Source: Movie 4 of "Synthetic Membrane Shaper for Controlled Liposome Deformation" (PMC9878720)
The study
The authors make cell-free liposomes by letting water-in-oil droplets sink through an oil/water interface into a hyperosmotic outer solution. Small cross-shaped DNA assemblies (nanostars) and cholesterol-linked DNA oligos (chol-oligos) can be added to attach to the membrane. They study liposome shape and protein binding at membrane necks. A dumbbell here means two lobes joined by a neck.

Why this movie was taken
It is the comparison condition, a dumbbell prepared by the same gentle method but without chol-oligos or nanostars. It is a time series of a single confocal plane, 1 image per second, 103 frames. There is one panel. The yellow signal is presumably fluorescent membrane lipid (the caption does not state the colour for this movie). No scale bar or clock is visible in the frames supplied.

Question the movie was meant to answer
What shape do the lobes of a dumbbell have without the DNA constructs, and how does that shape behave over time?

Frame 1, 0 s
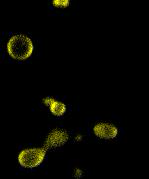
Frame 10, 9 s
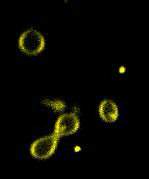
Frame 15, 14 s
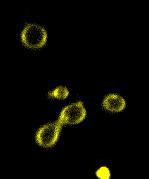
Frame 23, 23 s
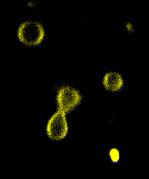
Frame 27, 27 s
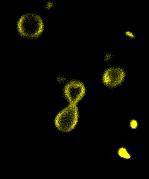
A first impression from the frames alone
A slow sheared or rotating flow appears to turn the dumbbell and carry neighbours around one another in the same sense. The notes treat drift, tumbling and hinge-like swinging as separate. Across the movie the turns share one sense. The dumbbell's axis turns counterclockwise from oblique at 0 s, through upright at about 23-63 s, to nearly flat at 102 s. The oval vesicle passes around the far lobe in that sense (0-52 s), and the small neighbour passes around the notched vesicle in that sense (58-102 s). From rough contact-sheet positions over the first 44 s, the round vesicle moves least along the shared drift direction, the dumbbell about twice as far, and the oval vesicle about three times as far, in the order of their positions across the field. That ordering is what a velocity gradient gives. If so, part of the reorientation is flow-driven. The gradient implied is only of order 0.01-0.03 per second. For a vesicle a few micrometres across that should rotate it more readily than deform it, so the fast lobe reshaping would still need thermal undulation or tilt. The size and the deformation estimate are inference, because there is no scale bar.

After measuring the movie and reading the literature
Dumbbell vesicle turns mostly by thermal jitter
One two-lobed lipid vesicle turned about 137 degrees, mostly one way, in 102 seconds, in random steps of the size expected from heat-driven jitter, while its drifting neighbours show at most a weak common rotation that would account for about a quarter of the turn.

The first reader proposed that a slow sheared flow turns the dumbbell and carries its neighbours round. The evidence is one dumbbell and four neighbours in one movie, and the decisive tests (tracer beads, height, a flow-free chamber) cannot be run on it. Two results also go against a purely thermal account, and I give them first. The net turn is larger than unbiased diffusion usually yields (p = 0.013), and the neighbours' common rotation is not quite zero (p = 0.02). Both were tested after the feature had been noticed.

The motion is partly as described. The dumbbell turned 137 degrees counterclockwise in 102 s, and a second axis measure agrees once it is isolated. The turn is not steady: it moves little for 17 s, jumps, stalls from about 35 to 60 s with reversals, then resumes. About 37% of one-second steps go the other way. The early speed order, round then dumbbell then oval, is present at two to three standard errors. Both named pairs sweep counterclockwise, though chance gives the larger sweep in 3-7% of simulations.

A flow gradient of roughly the size proposed is weakly supported, but it does not explain most of the turn. With shared drift removed, all centroids fit a rotation of 0.31 +- 0.15 degrees per second, against 1.34 for the dumbbell. Leaving out any one object keeps it between 0.29 and 0.42. In 400 simulated populations, a uniform rotation of 1.34 never gave a fit so low. The timing does not match either: the dumbbell turned fastest while the fitted field was indistinguishable from zero.

Thermal jitter accounts for the step sizes. Angular variance grows linearly, giving a rotational diffusion coefficient of 0.0033 rad2/s; an approximate calculation for lobes of this size in watery fluid gives 0.0026-0.0036. The pixel size behind it is inferred from the supplementary scale bar. One dumbbell in Movie 6 has a similar step variance and no significant net bias; Movie 5 could not be tracked.

What is seen is drift, jittery turning and a faint common rotation. What causes the faint rotation is untested. A local or unsteady flow is still possible, since dumbbell and field differ by only 2.1 sigma once the dumbbell's noise is counted.

The paper uses this movie for low-tension, fluctuating lobes; the passages and figures I checked, including Fig. S13, do not treat drift or rotation. Vesicle drift by diffusion and chamber convection is already described (PMC4853705), and Brownian turning of small bodies is established physics. The finding is ordinary.

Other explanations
(1) Flow drives most of the turn, 20%. For: the two p-values above; both named pairs sweep CCW; early speed order. Against: a uniform rotation of 1.34 deg/s is excluded (0 of 400 simulations); turning is fastest (frames 20-36, 2.57 deg/s) when the fitted field is 0.18+-0.38, and frames 58-103 turn at 2.1 with field 0.31+-0.22. However, dumbbell minus field differs by only 2.1 sigma once the dumbbell's own noise is included, so a local or unsteady flow survives. (2) Height-dependent drift near the floor gives the speed order, 10%. For: objects dim in and out of focus. Against: height shear alone gives no in-plane turn; z was not recorded, so untested. (3) Tracking artefact from the vesicle touching the upper lobe (frames 9-26), or lobe reshaping, 3%. Against: +102 deg occurs after frame 28 and two axis measures agree. (4) Rigid stage or field rotation, 2%. Against: neighbours would show the full 1.34 deg/s.

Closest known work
Nearest opened: PMC4853705 (searched passages). It states that diffusion and convective flows make free giant vesicles drift in the chamber, more so with flows arising from chamber assembly. Same: shared vesicle drift over seconds to minutes. Left over: only the angular track of one dumbbell and a 2-sigma common rotation, neither a new mechanism. PMC6906453 (searched passages): vesicles become dumbbells in imposed thermal convection and shear; differs by phase transition and deliberate flow. PMC8076158 (search listing only): roto-translational diffusion of small anisotropic colloids. PMC10444761 (opened, keywords not matched): not used as evidence. Eight searches found no tracking of a dumbbell vesicle's rotation.

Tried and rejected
Connected-component tracking merged the dumbbell with its neighbour in frames 9-26; replaced by a two-disc fit, checked with a second-moment axis. Threshold tracks had gaps; disc-filter tracks were used for the field fit, and some sit a few pixels off the round vesicle near the top edge. My first injection control is an algebraic check on the fit only; the 400-population simulations replace it. A full linear gradient mostly stayed within about 2 sigma. Movie 5 tracks jumped between beads and were discarded. Bright particles were too brief or clipped. An undulation spectrum was not attempted: lobes change focal plane, 1 frame/s is coarse, and pixel size is inferred.

